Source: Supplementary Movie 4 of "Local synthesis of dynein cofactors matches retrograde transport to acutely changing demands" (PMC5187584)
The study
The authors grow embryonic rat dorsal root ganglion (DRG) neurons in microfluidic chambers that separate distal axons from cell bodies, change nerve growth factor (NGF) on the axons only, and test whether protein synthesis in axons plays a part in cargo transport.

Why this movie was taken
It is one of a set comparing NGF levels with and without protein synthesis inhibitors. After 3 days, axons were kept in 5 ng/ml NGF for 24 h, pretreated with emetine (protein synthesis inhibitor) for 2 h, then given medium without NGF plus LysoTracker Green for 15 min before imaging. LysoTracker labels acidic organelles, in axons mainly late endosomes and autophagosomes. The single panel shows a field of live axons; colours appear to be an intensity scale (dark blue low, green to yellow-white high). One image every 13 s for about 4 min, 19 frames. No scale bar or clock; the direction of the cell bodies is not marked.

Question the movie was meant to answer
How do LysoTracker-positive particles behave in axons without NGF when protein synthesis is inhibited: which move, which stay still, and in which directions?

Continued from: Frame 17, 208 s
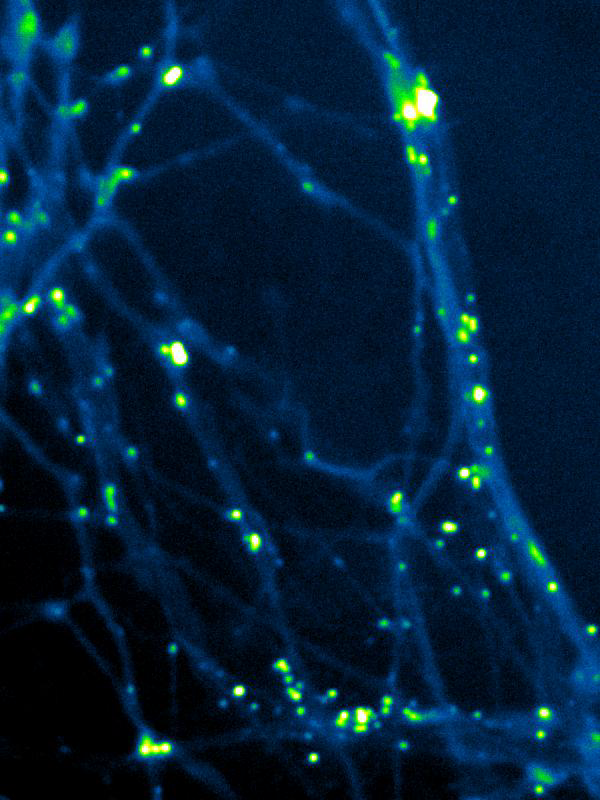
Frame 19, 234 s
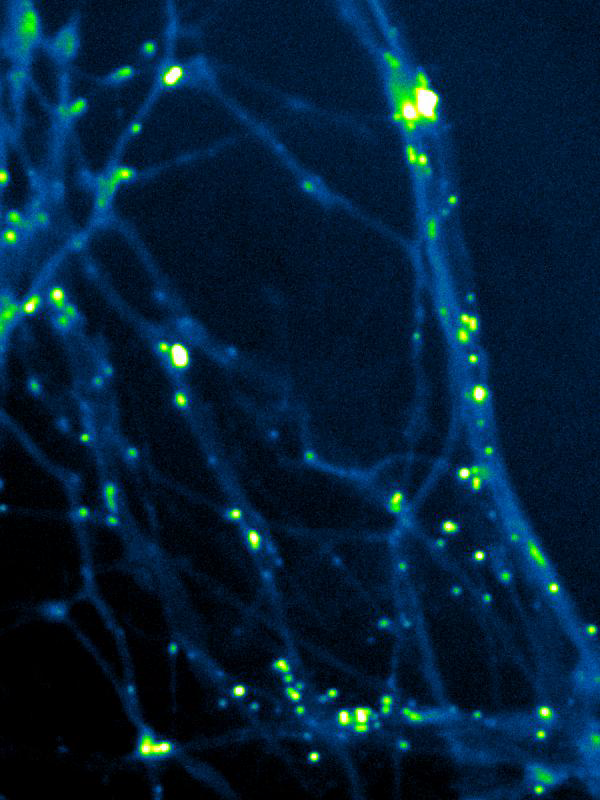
The run on the axon below the central bright cluster continues past the second bright organelle, so neither docking nor fusion held it there. That organelle loses its shoulder by 221 s as a dim acidic organelle emerges on its far side, two to three widths on, and by 234 s it lies another two widths or so farther along. Its pace is close to that of the preceding intervals, so no clear stop is visible at this sampling. A motor has therefore probably carried one cargo past two bright organelles. The first never moved; the second shifts by about half its width back toward the cluster, opposite to the passing cargo, so it was not swept along. It may be held on another track or pulled by its own motors. Broken tracks are an unlikely reason for the others staying still here.

The runner below the side-branch junction steps a little under one width outward, then holds. On the fine axon leading into the lower mesh, the faint organelle appears to return about two widths to where it was at 195 s, then stops, as opposing motors would produce.

Over about four minutes, these axons keep most acidic cargo arrested but still move a few organelles intermittently using existing proteins. Only conditions without emetine or with NGF can show what limits the rest, and without a marked soma side retrograde transport remains unassigned.

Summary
DRG axons carry acidic late endosomes and autophagosomes along microtubules, in general with dynein pulling toward the soma and kinesins outward. Here NGF had been withdrawn and emetine applied to block translation, so movement relied on proteins already made. From 0 to 234 s the axons stayed continuous and nearly all organelles kept LysoTracker, so neither fragmentation nor widespread acidity loss was evident. Most organelles at junctions, in the lower mesh and in the fascicle stayed parked.

A few axons showed probable motor-driven movement. Below the central bright cluster, a faint organelle crept about three widths from 0 to 52 s and stopped. Below the side-branch junction, another advanced from 65 to 104 s, then mostly stalled. In the upper fascicle, a dim organelle moved about three widths the opposite way between 39 and 91 s and parked. At the fascicle's lower end, one went forward, back and forward again. The longest run, below the central cluster, was first visible at 156 s, overlapped a faint resident at 169 s, and passed two bright organelles by 221 s, slowing from about five widths per interval to two or three. Existing motors therefore probably work intermittently, while most cargo is tethered or weakly pulled.

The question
The movie answers partly. Most LysoTracker-positive organelles stay still: about four in five puncta are found at the same place in most frames. A few move, and in both directions: the two main runs head away from the central cluster and the side-branch junction, while the upper-fascicle organelle travels toward the upper bright cluster. Because the soma side is unmarked, none can be called retrograde or anterograde, and sampling every 13 s could miss fast cargo.

The companion movies suggest the stillness is not simply due to NGF loss. In the NGF-free field without inhibitor, only about half of the puncta stay in place, and those seen only briefly at any one spot make up about a quarter, against 7% here. The baseline field lies between, and the NGF-stimulated field with anisomycin is as still as this one. This fits a need for new protein to keep acidic cargo moving, but these are single fields with different axon layouts and brightness. In cultured adult DRG axons, depleting LIS1 or dynein heavy chain reduces movement of acidic organelles in both directions (PMC9025594), so a dynein cofactor is one candidate for what is not being made; this movie does not report it.

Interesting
First, the long-running organelle passed two bright ones; the first did not move and the second shifted about half a width the opposite way. Arrest may be set by each organelle's motors or tethers rather than by broken tracks. Moderately sure; separate tracks or adjacent axons could explain it. Faster two-colour imaging with labelled microtubules, dynein and kinesin would test this.

Second, in the mesh above the tubular compartment, one of a close pair stepped away from its partner between 39 and 78 s and crept slightly farther later, while the partner, staying in place, lost most of its LysoTracker signal between about 156 and 195 s. The first may be interrupted motor pulling; the second may be loss of acidity in one organelle or a change of focus. Low to moderate confidence. A pH-insensitive membrane marker such as LAMP1, with and without a dynein inhibitor, would separate these.

Third, acidic organelles persist at branch points and crossings. These may be capture or degradation sites, or merely overlapping axons. Low confidence; test with sparse axon labelling, LAMP1 and LC3 markers, and electron microscopy.

